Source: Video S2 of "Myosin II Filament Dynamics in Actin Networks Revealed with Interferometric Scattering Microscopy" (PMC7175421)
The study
The authors build a cell-free actin-myosin network from purified proteins (chicken actin and muscle myosin II) on a supported lipid bilayer on glass, and image it without labels. A linker protein (HKE, with the actin-binding domain of ezrin) tethers actin filaments to the bilayer.

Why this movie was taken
It is part of the characterisation of how the actin layer forms on the bilayer, after actin filaments are added; this step comes before myosin. There is no fluorescent marker: grey level is interferometric contrast, from scattered light interfering with light reflected at the glass. Contrast scales with mass, and filaments have negative contrast values. The 445-nm laser setup was mainly used for actin; the laser for this clip is not stated. Single panel; the clock reads 0 to 12 s over about 130 frames. The small white outline is not explained, but probably marks a measured region. The scale bar length is not given.

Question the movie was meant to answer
How does the interferometric signal at one spot behave over time while actin filaments are depositing on the membrane?

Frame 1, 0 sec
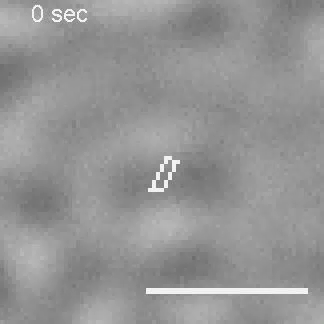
This is a stripped-down, cell-free version of the actin cortex: purified actin filaments settle onto a fluid lipid bilayer on glass, where HKE linkers can grip them through ezrin's actin-binding domain. In cells, ezrin ties cortical actin to the plasma membrane in a similar way. The study estimates 3600-5700 HKE per square micrometre, so a filament lying flat would have many linkers within reach, and each can diffuse with its lipid anchor. A captured filament can therefore be held yet still shift sideways. Myosin II has not been added, so any motion should come from thermal fluctuation, drift or binding and unbinding rather than motor pulling.

A filament is only about 7 nm thick, but its protein mass scatters enough light to lower the local signal. A filament landing in the outlined region, probably the measured spot, should therefore darken it, and its departure should reverse that.

At 0 s, no filament can be clearly traced. The membrane zone shows broad, weak dark and bright patches, and the outline lies in a modestly dark zone between two darker ones. The constant background of the first three seconds has been subtracted, so uneven glass, and any actin that stayed still on the bilayer through that period, is invisible here. The patches are therefore departures from that average: most likely actin fluctuating or diffusing near the membrane, though optical noise cannot be excluded from one frame.

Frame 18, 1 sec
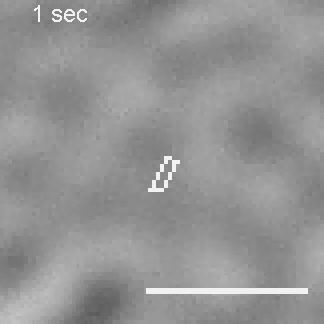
Actin has not newly settled at the measured spot by now, nearly two seconds in; the material near the bilayer is still mobile. The dark and bright patches rearrange almost completely within a few tenths of a second. The likeliest source is unbound filaments undulating and diffusing just above the membrane, although passing aggregates or optical noise could contribute.

Height could explain the mixture of dark and bright. As a filament rises, its scattered light shifts in phase against the glass reflection, so roughly 80 nm in water would flip its contrast at 445 nm. Brightening therefore need not mean that actin has left; weak brightening can also mean only that less actin is near than in the subtracted average.

A paired bright and dark streak near the field edge, well away from the measured region, strengthens around 1 s, fades and returns in a similar orientation, perhaps a filament lingering near the surface. The outlined spot only flickers, with no lasting dark line that would mark capture by HKE.

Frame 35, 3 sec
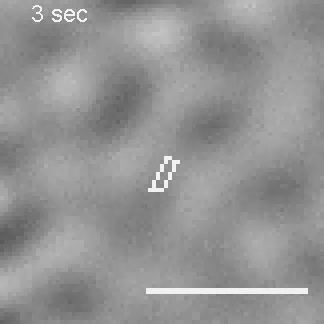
An actin filament, or a small bundle, probably came close to the bilayer for about half a second without being held in place. Around 2 s, an elongated dark streak with bright flanks appears well to one side of the measured spot, far stronger than its surroundings. It keeps roughly the same orientation while shifting sideways and changing in apparent length, then weakens. By 3 s a similar streak lies farther along that side, either the same filament or another.

This strengthens the case for a lingering filament, since random optical noise would be unlikely to keep its shape and orientation this long. The bright flanks are probably diffraction or background-subtraction effects, not separate filaments. The movement suggests thermal diffusion with few or no HKE attachments; several linkers should make it steadier, although they can slide in the lipid.

Elsewhere the weaker patches keep rearranging, and the measured spot only flickers near background, so no lasting deposition has occurred there.

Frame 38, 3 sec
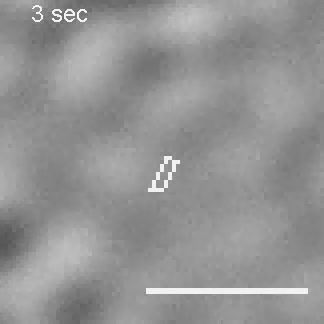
Actin, probably one filament or small bundle, stays near the bilayer at the edge of the field through these few tenths of a second, but it is still moving rather than firmly held. Its dark streak shortens to a compact spot, lengthens again along nearly the same slant, then partly withdraws out of view, while its bright flank persists and follows each change. The flank's bending around the compact spot fits diffraction around a filament end better than a second filament. The end is probably fluctuating thermally, tilting or sliding; one or two HKE attachments out of view could keep it nearby, but so could slow diffusion of a long, free filament.

Actin farther away is more transient: a broad curved bright and dark band forms beyond the measured spot and breaks up by the next tenth of a second, perhaps overlapping filaments above the membrane. The measured spot stays near background, so nothing has settled there yet.

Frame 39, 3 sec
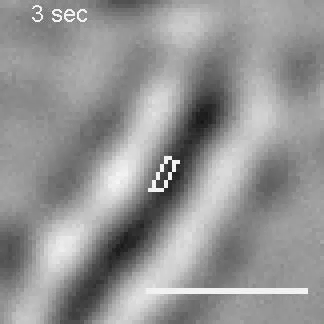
A long actin filament, possibly a small bundle, has now come down onto or very close to the bilayer across the measured spot. The spot was near background in the previous frame. Now a continuous dark line runs through it, from beyond the field edge to an end past the spot, all within the same clock second. Polymerisation would be far too slow for this, so a preformed filament probably dropped in from solution.

The line stays dark along its length, suggesting that the filament lies nearly flat at one height. The roughly parallel bright flanks and fainter outer dark bands fit diffraction from one object rather than neighbouring filaments. Its darker stretches could be slight height differences or overlap with other material.

A dark patch already lay on this path near the field edge, so one part may have touched first and the rest followed, perhaps as HKE linkers bound along it. Only persistence in place would show capture.

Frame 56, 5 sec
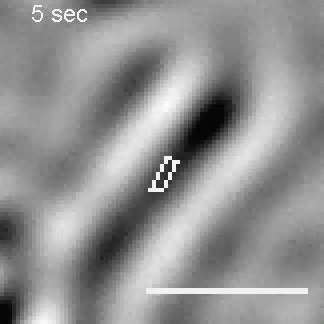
The actin filament, or small bundle, has stayed across the measured spot for well over a second, much longer than the earlier visitors, so it is probably now tethered to the bilayer. Capture seems to finish quickly: over the first 0.4 s after touchdown the line shifts slightly sideways and darkens further at the spot, then holds its place with only flicker. That would fit a filament settling closer as HKE linkers engage.

The stretch near the visible end stays the darkest part. It need not carry extra protein or lie lower: in coherent imaging a line darkens just inside its end, because the bright diffraction fringe of neighbouring filament is missing on one side. A local height difference or overlapping actin could add to this.

The other arm is less settled. Around 4 s the dark line no longer reaches the field edge and fades inside it. Because the near end has not moved, the filament did not simply slide along its length; its far part more likely lifted or swung out of focus, like a loose tail. A separate very dark object appears at the field corner by 5 s, perhaps more actin arriving or that tail bent aside.

The dark band beside the near end has strengthened mainly on one side, so a neighbouring filament may be adding to the diffraction.

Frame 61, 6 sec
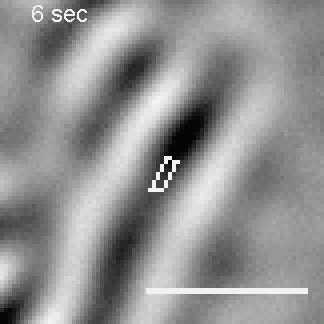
The actin filament, or small bundle, is still held across the measured spot, which stays dark, but its two arms are moving around that region. Over about half a second the dark line becomes steeper, by roughly 5-10 degrees: the part beyond the spot shifts to one side and the far part to the other. With no motor present, thermal motion is the likely cause. HKE linkers gripping mainly near the middle would allow it, but so would a stiff filament turning about its own centre while many linkers slide with it in the lipid.

The darkest segment also creeps toward the spot while a fainter tip stays visible beyond it. Darkening just inside a filament end comes partly from diffraction, so this shift probably means that the tip has lifted slightly or weakened, rather than that protein has moved along the filament; overlap with other actin is also possible.

The far part again runs dark to the field edge, so that loose tail has probably come back down. The corner object surges inward and withdraws beside it, so it is probably separate, untethered actin. The one-sided neighbouring band flickers but ends stronger, still consistent with a nearby filament.

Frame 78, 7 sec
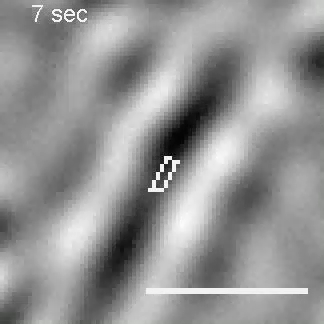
The actin filament, or small bundle, remains captured across the measured spot, which has now stayed dark for over three seconds while both arms keep fluctuating. The line alternates between steeper and shallower slants within tenths of a second but does not drift away, as expected for thermal bending and pivoting around a stretch held at the bilayer. HKE probably holds it there, although the attachments themselves cannot be seen.

The darkest segment beyond the spot thins and fades, thickens again, then fades and thickens once more, without advancing steadily; the creep I noted earlier was probably part of this fluctuation. Bound mass is unlikely to change so quickly and reversibly, so changes in height, or brief overlap with other actin, are likelier. The far arm also dims and darkens near the field edge, so it is still loose.

The neighbouring band has weakened while the main line persists, which favours a separate, untethered filament over diffraction alone. Other actin still comes and goes: the corner object fades and partly returns, a dark object touches the edge beside the loose arm for a few tenths of a second, and another reaches the opposite edge and stays there.

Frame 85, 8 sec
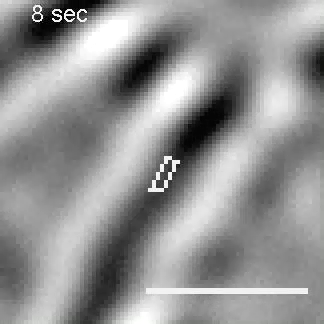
The captured actin filament, or small bundle, stays across the measured spot, now for more than four seconds. The spot is slightly paler at 8 s, but it has reached much the same level several times since landing, so this is ordinary flicker rather than loss. The arm beyond the spot swings to a shallower slant, by several degrees, yet stays strongly dark instead of fading and recovering as before. That stretch is probably lying steadily close to the bilayer while still free to move sideways, as linkers sliding in the lipid would allow; overlapping actin could also explain its strength. The opposite arm keeps dimming and darkening, so it still looks looser.

More actin arrives late in the interval: a strong dark streak with a bright flank appears at the corner within about a tenth of a second, at a shallower slant, again too fast for growth. The neighbouring band darkens sharply at the same time, so I was too quick to favour a separate filament there; overlapping diffraction from the captured filament and the newcomer could produce much of it. The dark object at the opposite edge has stayed in place, so it may be lingering at the membrane.

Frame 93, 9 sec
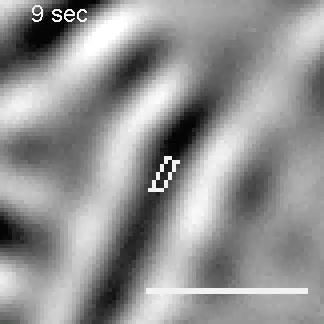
The captured actin filament, or small bundle, still holds at the measured spot after more than five seconds. The spot darkens over this interval to about its deepest level since the landing, so the paler phase near 8 s was probably a small change in height or lateral position rather than lost protein or release.

Both arms pivot again: the line becomes steeper by nearly 10 degrees, the strongly dark segment shifting to one side and the opposite arm to the other. The point that moves least lies just beside the spot, on the loose-arm side; the spot itself shifts less than half as far as the dark arm. Linkers sliding in the lipid could allow this swing even if many are attached.

The newcomer at the corner keeps its slant throughout, so it may be settling too. The band between it and the captured filament flickers and ends weaker, so diffraction from these two is not its whole explanation. The dark object at the opposite edge fades, so it was not firmly held, and more actin probably comes and goes at the field edge beside the loose arm, where a dark object fades and returns.

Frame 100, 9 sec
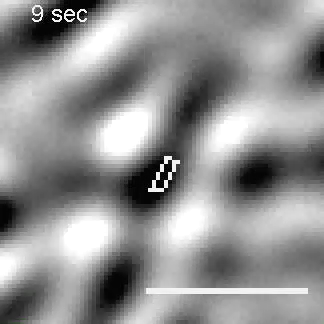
A second actin filament, or small bundle, has probably just landed across the captured one, almost at the measured spot. Through most of this interval the captured line only flickered in contrast. Then, within about a tenth of a second, a shallower dark band appears from the field edge beside the loose arm, through the spot, to the opposite side. Growth could not be that fast, so this is again a preformed filament coming down.

The pattern fits two crossing scatterers. Their dark signals add at the junction, which becomes very dark, and their bright flanks reinforce in the four angles between them. The captured filament now looks broken on either side of the junction, but the newcomer's bright flanks probably cancel its signal there; severing is unlikely, as no severing protein is described. A compact aggregate would not explain the crossing band.

The spot's darkening therefore probably reports added actin mass. Only persistence would show that HKE has captured the newcomer. The recurring dark object at the field edge lies on its path and may have been part of it.

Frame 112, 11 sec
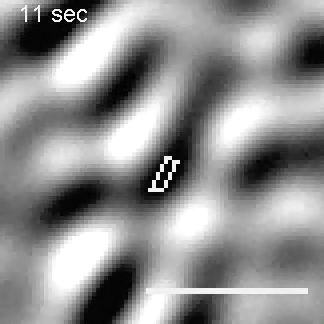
The second actin filament, or small bundle, has stayed across the captured one for over a second, so a brief touchdown is less likely and HKE may now be gripping it. Away from the crossing it lowers the signal by about as much as the first did, so the two probably contain similar numbers of filaments. Its arm on the captured filament's looser side first darkens all the way to the field edge, joining the recurring edge object, which supports my guess that they are one filament. Within a few tenths of a second, the outer stretch fades while the inner stretch stays dark; the tip probably lifted, though sliding inward is possible. Both arms also end at a steeper slant, consistent with thermal pivoting around the junction.

The captured filament's previously strong arm fades, then darkens into a continuous line through the measured spot, while its opposite arm strengthens to the field edge. This recovery argues further against severing. The spot has reached the bottom of the display range, so its steadiness cannot show whether mass is still changing there; the persisting band on both sides is better evidence that the added actin has not left.

The band beside the corner filament also strengthens, perhaps from another filament or overlapping diffraction.

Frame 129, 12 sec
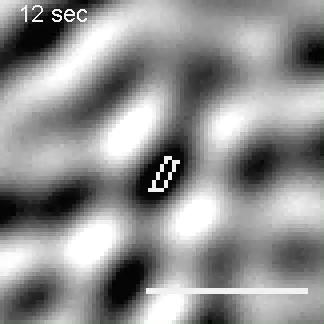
The second actin filament, or small bundle, remains across the captured one for over two seconds, so HKE has probably tethered it near the crossing while its ends stay mobile. Its faded outer arm darkens again to the field edge within about half a second, while the inner stretch stays in place and then weakens. That favours a lifted tip settling back over the inward sliding I allowed for, although another filament could have joined it. The outer stretch now lies shallower than the inner one, as if the arm bends.

The captured filament loses continuity again: one arm fades just beyond the junction, and the other no longer reaches the field edge. Such fading has reversed before, so height changes or interference with the crossing filament are likelier than loss. The band beside the corner filament also fades.

The measured spot stays at the darkest displayable level to the end. Its record fits stepwise deposition: flicker from passing actin, abrupt darkening as one filament lands, then added mass from a second whose full size at the spot is hidden by that limit. A partial loss there would be hidden too, but the two lines still crossing it show no sign of release.

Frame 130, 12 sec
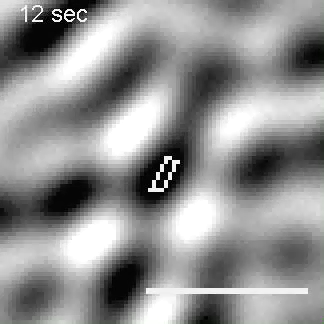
The two crossing actin filaments, or small bundles, stay in place as the clip ends, with only small changes that are no larger than their usual flicker. The captured filament's arm that had faded just beyond the junction darkens slightly and joins the measured spot more clearly. That again favours a change in height or interference over lost actin, though one step this small cannot prove it. The crossing filament's outer tip weakens at the field edge while its inner stretch darkens, as expected if HKE holds it near the junction and leaves the tip loose.

Both lines still run to the measured spot, so both filaments probably still lie there. The spot itself is at the darkest level the display can show, as it has been since about 10 s, so neither a further gain nor a modest loss of actin mass would be visible. Twelve seconds is also too short to tell lasting attachment from slow unbinding.

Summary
Preformed actin filaments diffuse above a fluid lipid bilayer until some come to rest on it, probably gripped by HKE linkers that can themselves move with the lipid. With no myosin present, the motion is most simply explained as thermal.

From 0 to 3 s, weak patches rearrange within tenths of a second and one streak lingers briefly near 2 s, as expected for unbound actin passing near the surface. The average of these three seconds has been subtracted, so any actin already lying still is invisible and the clip shows only new arrivals. Late in the 3 s clock second, a long filament or small bundle lands across the measured spot and stays. Its arms pivot and fade reversibly through 9 s, while the stretch at and beside the spot stays dark, suggesting that the bilayer holds it. Another filament appears at the corner by 8 s, within about a tenth of a second, and remains. Late in the 9 s clock second, a second filament lands across the first, almost at the spot. Both remain to 12 s with mobile ends, so the layer builds by arrival of whole filaments rather than by visible growth.

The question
The signal at the spot falls in steps as filaments land. It flickers around its own 0-3 s average, then drops within about a tenth of a second late in the 3 s clock second and deepens over the next few tenths. It then holds for six seconds with reversible flicker and no sustained recovery, at roughly 70% of the way from background to the display floor. Late in the 9 s clock second, when the crossing band appears, it drops again and by 10 s is at the floor, where it stays. The 3, 7, 9 and 12 s frames show these levels.

The movie answers the question clearly for the time course but only partly for its cause. Removing the earlier pattern leaves the second arrival as one continuous band, with about the same depth away from the crossing as the first. That fits two filaments, or two similar bundles, adding their signals. Height and overlapping diffraction also change contrast, and because the final level is clipped, the second step cannot be sized at the spot itself, nor a small later loss excluded.

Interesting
1. The first filament's arms swing in opposite directions about a point just beside the spot, by several degrees either way, far more than passing background actin would produce. Clustered attachments could do this, but the study's HKE density of thousands per square micrometre makes scarce linkers unlikely; a stiff filament rotating about its own centre on linkers that slide in the lipid fits as well. Ezrin complexes can also slide along actin while resisting detachment (PMC9355349), though that was shown with a different construct. I am confident of the pivoting, less of the cause. Varying HKE density or using a gel-phase bilayer should change the swing.

2. The second filament lands almost on the first (9 s). Bound actin might catch newcomers, through entanglement or HKE concentrated beneath it, and so seed the network; a fluorescent ezrin linker does gather under actin filaments on such bilayers (PMC7616522). I have low confidence: this is one event, and the spot may have been chosen because of it. Comparing many landing positions with random placement, with and without HKE, would test it.

3. The passing streak, first filament and corner filament share a broadly similar slant, while the crossing filament is shallower. Residual flow from adding actin, or alignment by neighbours, might orient landing filaments; chance is quite possible. Measuring many landing angles after turning the flow direction would separate these.

